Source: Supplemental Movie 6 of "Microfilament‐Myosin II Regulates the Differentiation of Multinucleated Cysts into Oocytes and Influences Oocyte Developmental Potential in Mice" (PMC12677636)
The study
The authors examine how germ cells of the fetal mouse (ICR) ovary become oocytes, and test the role of actin microfilaments and myosin II with drugs and siRNA. They describe large germ cells with 2-4 nuclei, which they call multinucleated cysts.

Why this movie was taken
Cysts that the authors judged to be expelling a remnant were isolated from ovaries and watched live in control medium or in medium with cytochalasin B (CB), a microfilament-depolymerising drug. This is the CB movie; the label reads "CB E17.5 4min" (E17.5 = embryonic day 17.5). Whether "4min" is the length of the recording or a time point is not stated. Single panel, transmitted light, no fluorescent marker apparent. Red arrows in the opening frame mark two cells or groups; the paper does not explain the arrows. Ovary cultures used 2.5 µg/mL CB; the dose here is not stated separately. Frame interval unknown. The scale bar is labelled 200 pixels, with no micrometre value.

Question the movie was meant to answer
Does the shape of these isolated cysts change over time in cytochalasin B, and if so, how?

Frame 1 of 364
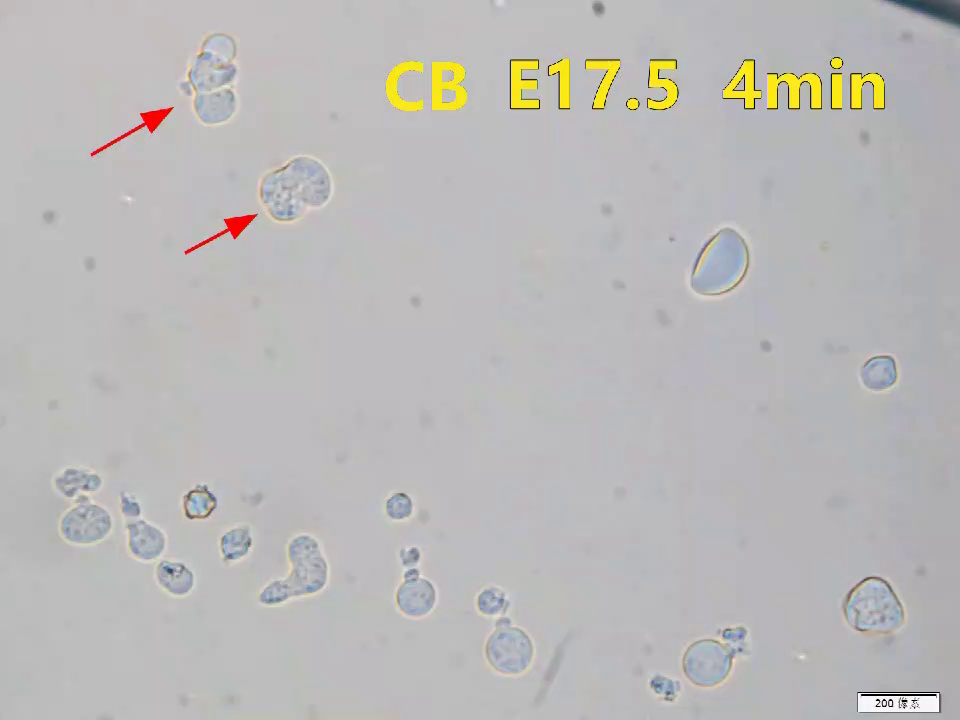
These are germ cells freed from the fetal mouse ovary at E17.5, around the time germline cysts are breaking down and oocytes are forming. Mouse germ cells divide with incomplete cytokinesis, so sisters stay joined by bridges. Whether sisters then feed the future oocyte is contested: some work reports cytoplasm and organelles passing to it [PMC8249907], while photoconversion tracking finds no detectable transfer of mitochondria or centrosomes [PMC13226715]. The authors propose that multinucleated cysts expel a remnant. Such shape change would normally draw on the cortex, where myosin II pulls on actin filaments to raise tension and tighten necks. Cytochalasin B caps filament barbed ends and weakens that network, so the movie asks whether cyst shape still changes without it.

At the start, the cells already hold strongly non-spherical shapes. One arrowed group is a stack of about three lobes with deep clefts between them; the other is a granular, two-lobed body with a notch on one side. Several unmarked round cells carry a small granular cluster on a narrow neck, in places through a distinct knob of the cell's own surface; these could be remnants, blebs, or dying neighbours still attached. Without a membrane or nuclear marker, I cannot tell whether the lobes share cytoplasm or merely adhere. Prior drug exposure is unknown, and a single frame cannot show whether any neck is tightening or relaxing.

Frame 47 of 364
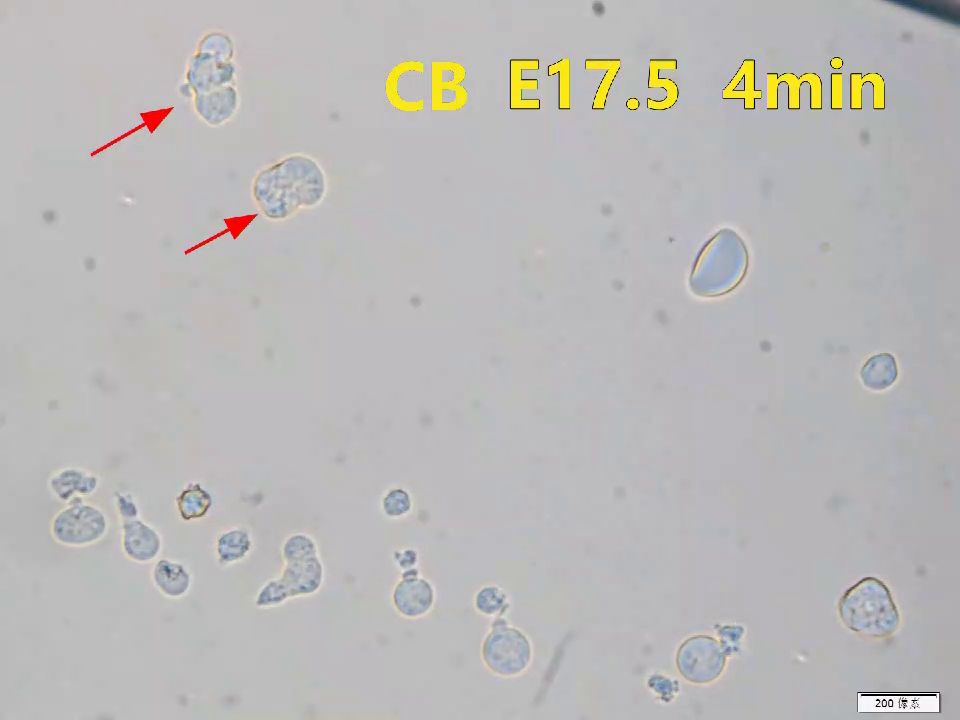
The germ cells and cysts almost hold their shape over this stretch: both arrowed cysts and the curved cyst stay as elongated as they began (long-to-short axis about 1.6, 1.3 and 1.6 to 1.7). Two local changes stand out. The unmarked curved cyst gains a slight notch on its smooth outer bend, setting its round end lobe off a little from the broader middle lobe. The bottom lobe of the arrowed three-lobed group loses its even curve and narrows to a blunt tip, while the cleft above it becomes less crisp.

Cytochalasin B therefore has not frozen every outline. A patchily weakened cortex could let stronger regions pull inward and weaker ones bulge, or surviving actomyosin could be narrowing the waist. Rolling could also bring an existing cleft into profile, since the cells drift slightly together.

The arrowed two-lobed body stays notched. The round cells keep their granular clusters on necks and knobs, so I see neither release nor reabsorption. With no known frame interval, this stability cannot yet be credited to the drug.

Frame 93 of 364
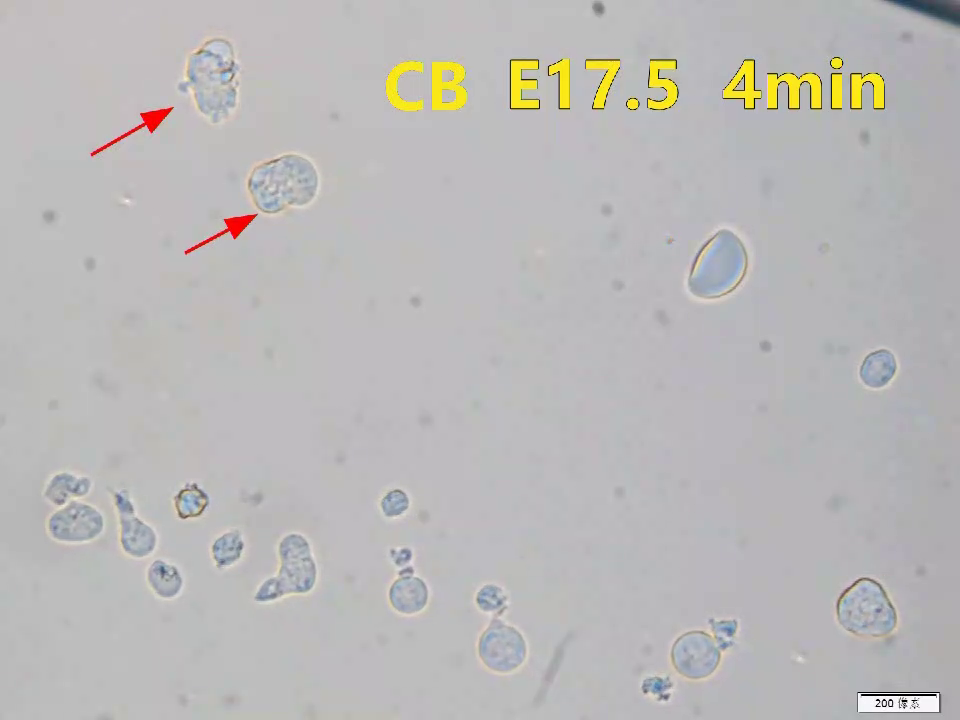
The cysts begin to shorten in cytochalasin B, and protrusions that held attached clusters begin to sink back. The arrowed three-lobed group changes most: its cap settles partway into the body, the cleft below fades, and its long-to-short axis falls from about 1.65 to 1.4. Its bottom lobe breaks into a ragged fringe of small projections. A patchy cortex could let pressure push out small blebs where membrane is poorly supported; early cell death or a turn exposing a rougher face could look the same. No piece is released.

One large round cell's knob, which faces its granular cluster, flattens from a bead into a low cone. The oval cell of the corner pair likewise draws in the small bead between it and its neighbour, leaving a low peak. If actomyosin tension had been holding these necks narrow, losing it would let surface tension pull the knobs back; tilting could hide one knob, but two together make it less likely. The clusters themselves stay beside the cells.

The curved cyst's notch becomes a little shallower and the tail looks more set apart, which weakens the idea of steady actomyosin narrowing at that waist. The arrowed two-lobed body keeps its notch but its opposite side fills out.

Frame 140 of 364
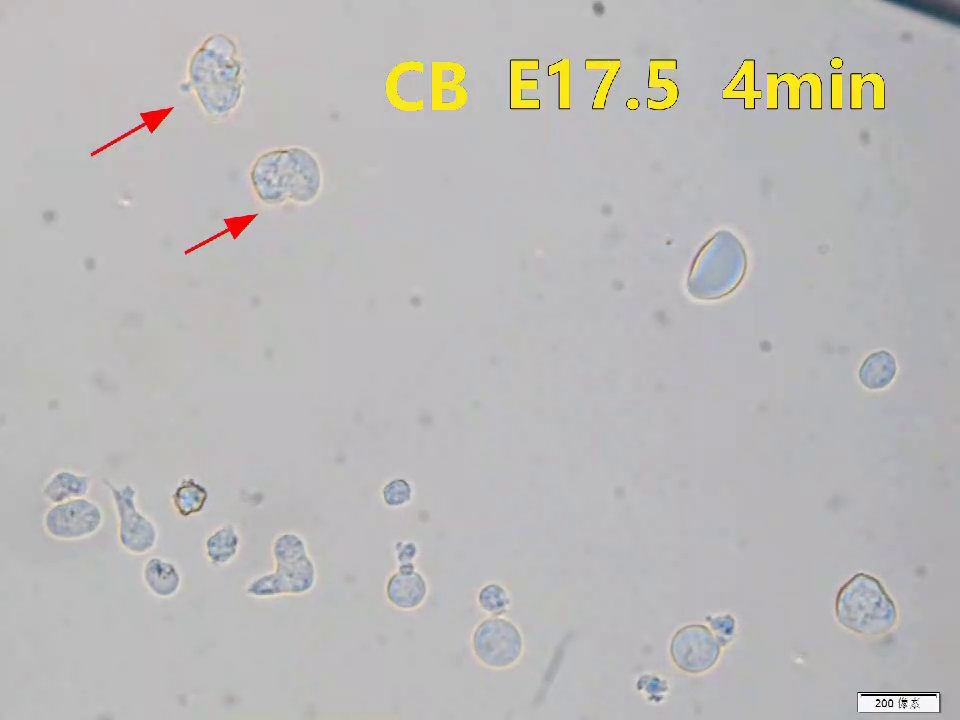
Attached material continues to be drawn toward the germ cells in cytochalasin B, rather than expelled. The large round cell's cone flattens completely, leaving a smooth sphere with its granular cluster close beside it. In the tailed neighbour, the constriction between the round body and its granular end fades, so the two become one continuous tapered cell, with a fine thread trailing from the tip. In the corner pair the oval cell loses its peak and lies flat against its neighbour. Relaxing necks under residual surface tension would do this; turning could mimic any one case. Without a cytoplasmic marker I cannot say that contents flowed back.

The unmarked curved cyst becomes more compact overall (long-to-short axis about 1.6 to 1.4) as its tail swings in and thins, though its waist shows a little more clearly. Pressure-driven flow beneath a soft cortex, residual actomyosin or rolling could each make that local notch.

In the arrowed three-lobed group, the ragged fringe on the bottom lobe smooths into a nearly continuous edge, which argues against steady disintegration. In fetal germ cells, actin builds up in blebs as they contract [PMC13226715], so either some actin still reassembles or the group has turned. The arrowed two-lobed body shortens slightly and now shows its notch centrally between two similar lobes.

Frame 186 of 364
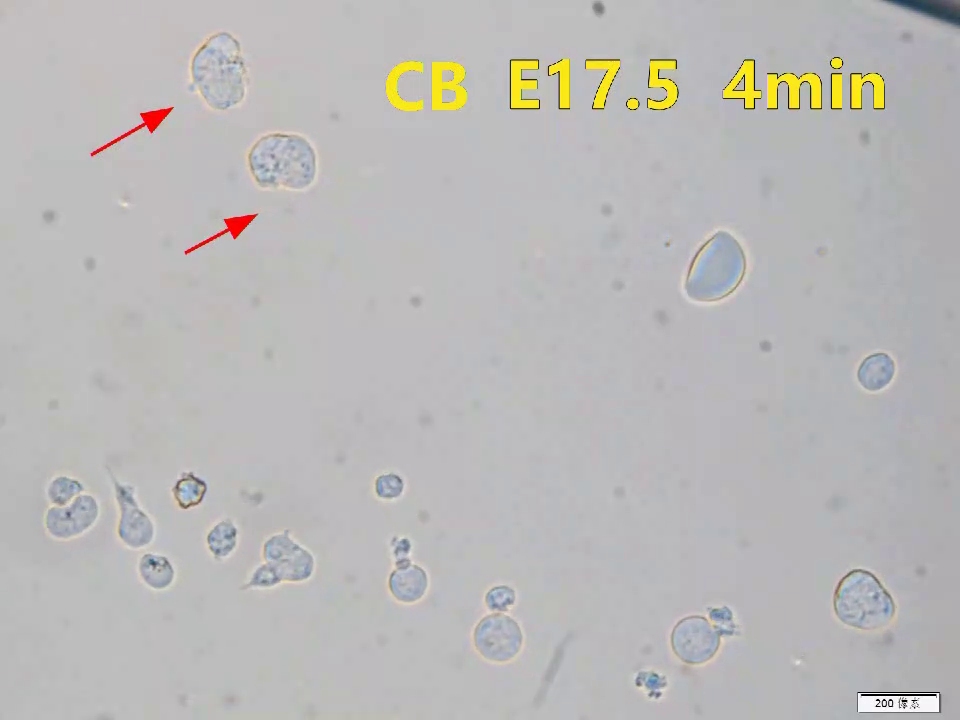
The germ cells are losing their lobes without splitting, which fits relaxation of clefts better than constriction. The upper arrowed group changes from a capped, cleft body to a more continuous ovoid with a small irregularity on one flank (long-to-short axis about 1.4 to 1.3), and the arrowed two-lobed body's notch becomes shallower. With actomyosin weakened by cytochalasin B, residual surface tension could be pulling connected lobes together; rotation could also hide a cleft.

The unmarked curved cyst's waist first softens, then its end and middle lobes appear as one compact body with a small new projection, while the tail is shorter and more sharply set off but still attached. In the corner pair, the lower cell goes from oval to bean-shaped around its small neighbour. The granular cluster of the large round cell settles more closely against it.

Softening and bending begin gradually, but late in the interval every cell steps at once, between two successive frames, while marks on the dish stay still. A stretch of recording is probably missing there, so the curved cyst's sudden compaction cannot be read as a fast contraction. The round cells keep their granular clusters, so expulsion there remains incomplete.

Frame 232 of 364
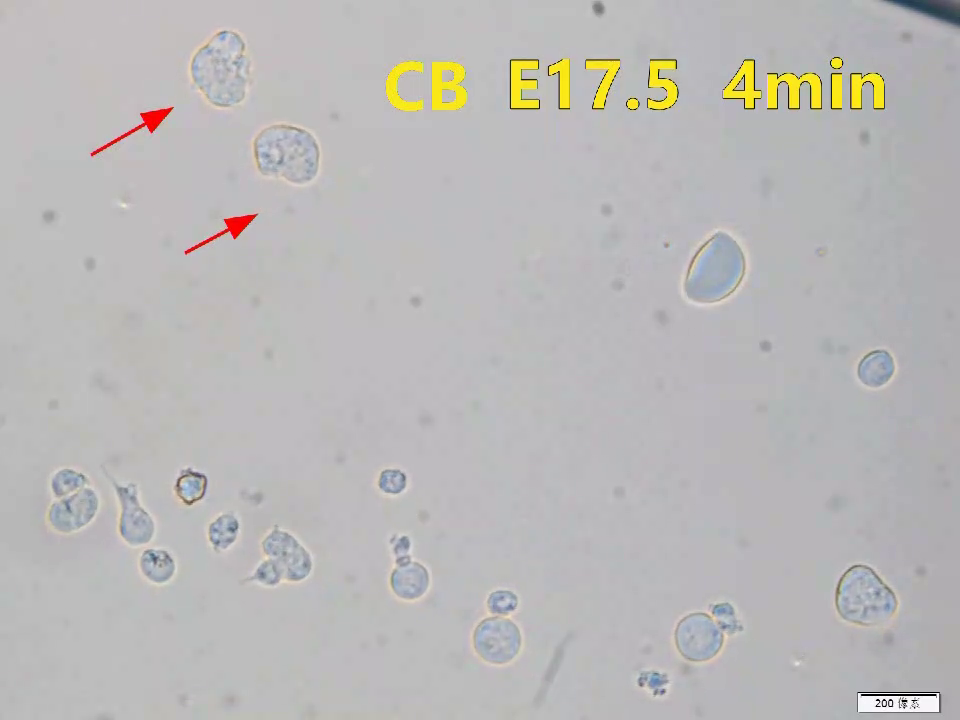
The germ cells stay compact in cytochalasin B while clefts redraw locally on their surfaces. The unmarked curved cyst keeps folding up (long-to-short axis about 1.3 to 1.1): its tail lobe rounds and comes closer to the end lobe, with a notch between them. The upper arrowed group stays about as long as before, but its cap is marked off again by an indented flank, and the small bead on its other flank dwindles almost to nothing, whether drawn in or turned under. The arrowed two-lobed body keeps its notch but now looks unequal, with a smaller and a larger lobe.

The returning clefts are therefore not a return to the stretched starting shapes. Pressure shifting cytoplasm beneath an unevenly weakened cortex could produce them, as could residual actomyosin; slow turning of loose cells remains just as plausible, particularly for the two-lobed body, which also drifts.

In the corner pair, the lower cell changes from bean-shaped to fuller, and its small neighbour now lies against a flatter contact. Adhesion between soft cells could flatten that boundary, but the frames do not show fusion. The round cells retain their granular clusters, so outlines still vary in the drug without visible expulsion.

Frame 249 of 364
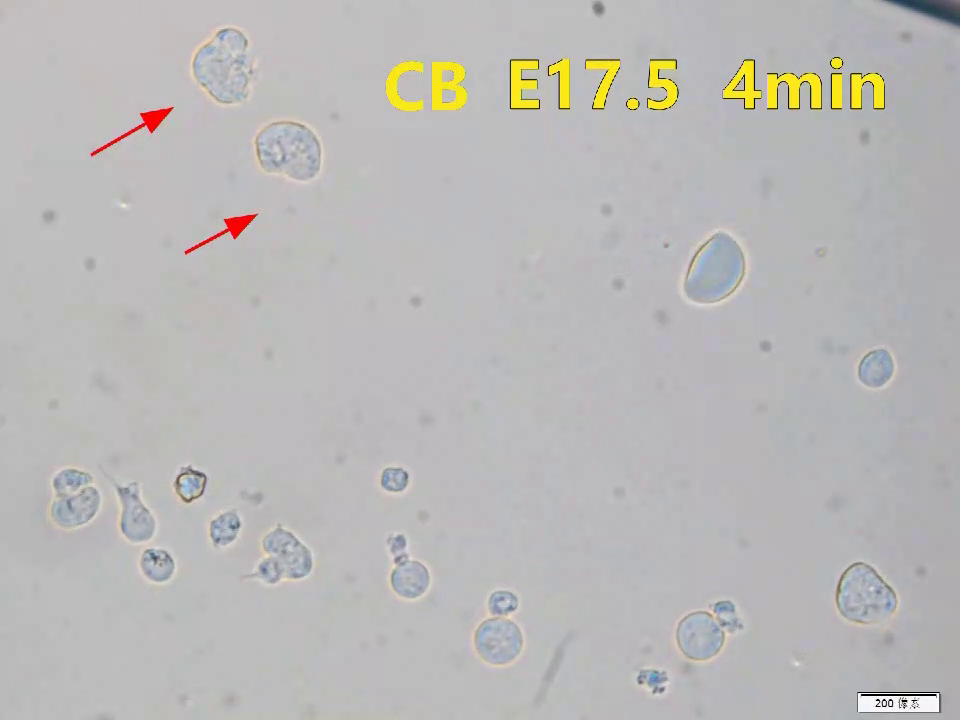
The upper arrowed cyst roughens along one flank in cytochalasin B without lengthening again, and neither arrowed cyst sheds a piece. Its small rounded cap stands out more clearly at the top and the indented flank gradually becomes ragged, with fine projections. A cortex that is poorly attached to the membrane in places would let internal pressure raise such small blebs, though early injury or a turn exposing a rougher face could look alike. The arrowed two-lobed body's notch becomes slightly shallower, as expected if tension holding the cleft were relaxing, but its overall proportions do not clearly change and slight rotation would also hide a notch.

In the corner pair, the lower cell again curves around its small neighbour, and a cleft opens at the edge of their contact. This argues against the pair progressing toward fusion. The curved cyst keeps its tail lobe, and the round cells keep their granular clusters, so I still see no expulsion.

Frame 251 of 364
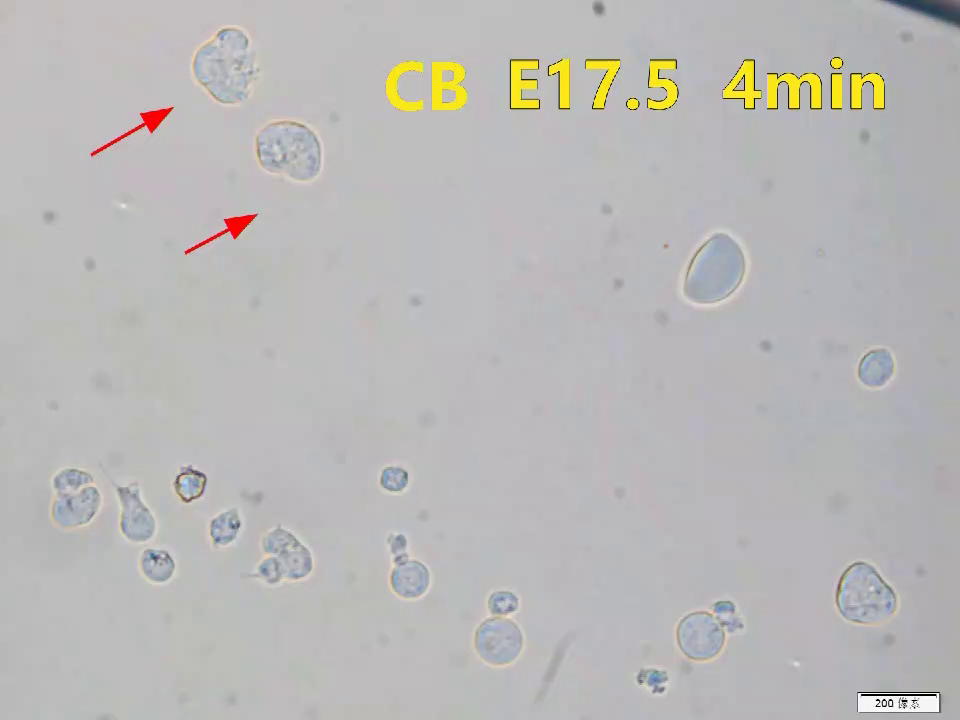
The germ cells do not convincingly change shape over these two frames. The upper arrowed group keeps its small cap and ragged flank, the arrowed two-lobed body keeps its shallow notch, and the round cells still hold their granular clusters. The cleft between the curved cyst's body and its tail lobe looks slightly crisper, and fine texture shifts in separate cells, but the empty medium changes in the same step, so a change in the image itself explains this better than contraction.

The ragged flank therefore persists briefly rather than flickering away, but so short a step cannot tell stable blebs from injury or from a rough face turned into view. The large, smooth, teardrop-shaped body also keeps its tapered end. A freely suspended, fluid cell governed only by surface tension would tend to round up, so residual cortical stiffness or attachment to the dish is probably holding it, if it is a living cell at all.

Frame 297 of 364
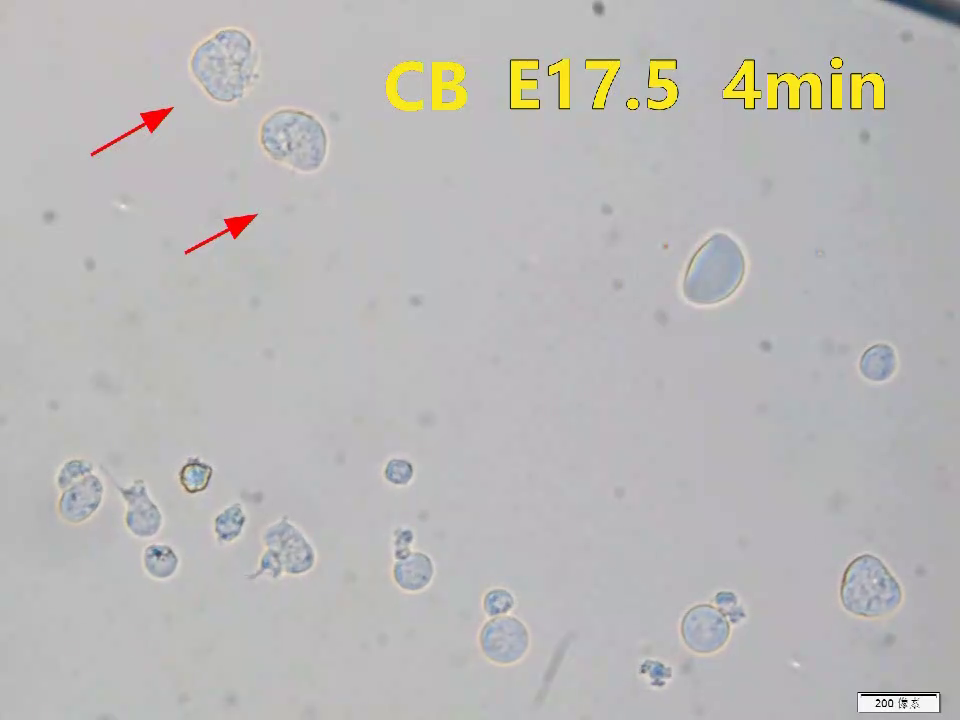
The upper arrowed cyst takes its cap back toward the main body in cytochalasin B, becoming a more compact ovoid (long-to-short axis about 1.2 to 1.1), and its flank fringe shrinks to a few projections. A ragged outline that recovers again argues against one-way disintegration. Residual tension could be drawing the lobes together, or the group may have turned in place, since it barely drifts. The arrowed two-lobed body drifts further and its notch opens into a gentle hollow, as a relaxing cleft would, though turning explains this easily.

The unmarked curved cyst changes gradually: the waist between its main lobes fades into one broad body, while its round tail lobe narrows into an irregular, pointed process that stays attached. Cytoplasm may have drained from the tail into the body, but collapse or rotation of that lobe would look similar.

In the corner pair, the lower cell becomes oval and its small neighbour more irregular, still touching. Round cells keep their clusters, so no expulsion is visible. The teardrop body hardly moves while most cells drift, favouring attachment to the dish.

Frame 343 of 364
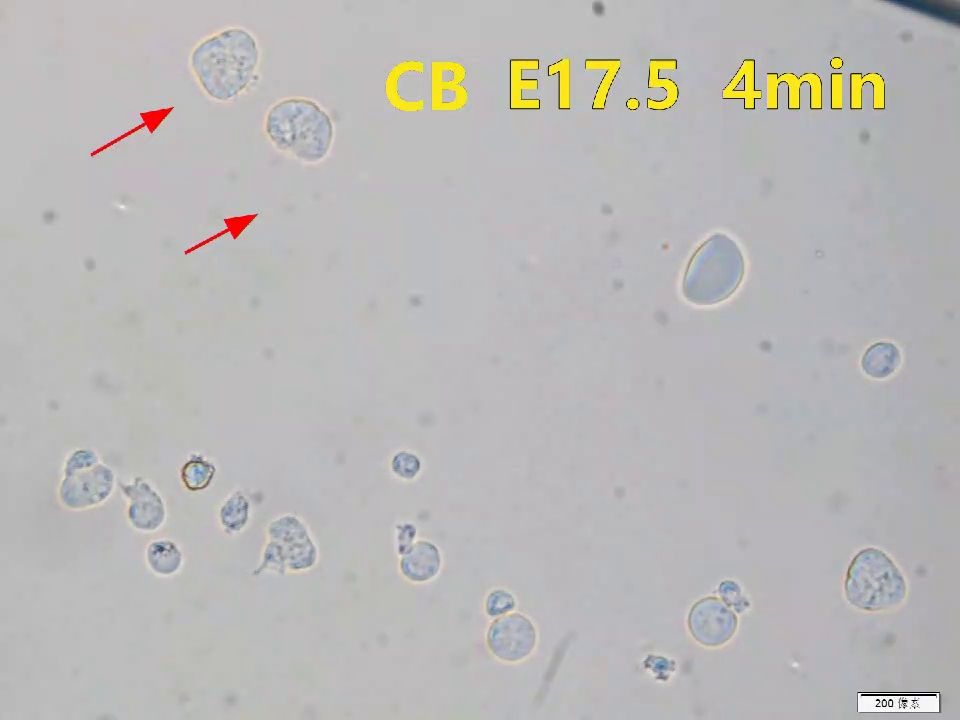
The upper arrowed cyst continues to fill out in cytochalasin B: its indented flank gradually disappears, leaving one small projection on a fuller body. Residual surface tension beneath a weakened cortex could erase the cleft this way, though turning in place could also hide it. The arrowed two-lobed body drifts on with a shallow hollow where its notch was, neither recovering the cleft nor becoming a sphere.

The unmarked curved cyst draws its pointed tail closer against the body, while an upper lobe becomes distinct again. A neighbouring tailed cell shortens its long, thin process and becomes plumper. Losing actin support could let such a process collapse back, but it may also have tilted out of focus.

In the corner pair, the lower cell again bends around its small neighbour, without fusing. One round cell's granular cluster swings around its edge, showing that loose cells do turn, which strengthens rotation as an explanation for the reversible outlines. The clusters remain attached, so no expulsion is visible.

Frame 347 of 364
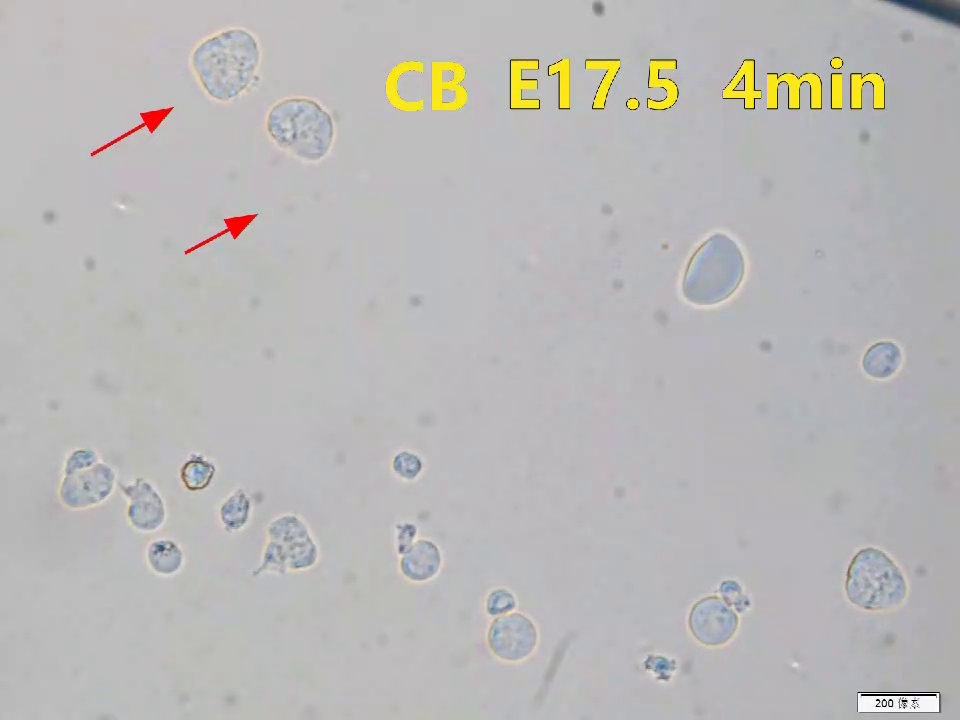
The germ cells do not visibly change shape over these four frames; they only drift very slightly together, while the teardrop-shaped body stays put, as expected if it is stuck to the dish. The upper arrowed cyst keeps its fuller outline and single small projection, and the arrowed two-lobed body keeps its notch, so neither rounds up further nor pinches.

The curved cyst still holds its thin, pointed tail, and the tailed neighbour stays plump with its short process. Such thin extensions would tend to be pulled in by surface tension, so some residual actin, other cytoskeleton or adhesion to the dish is probably supporting them in cytochalasin B. The round cells keep their granular clusters, so no expulsion is visible. This step is too short to separate true shape change from slow turning, or to credit the stability to the drug.

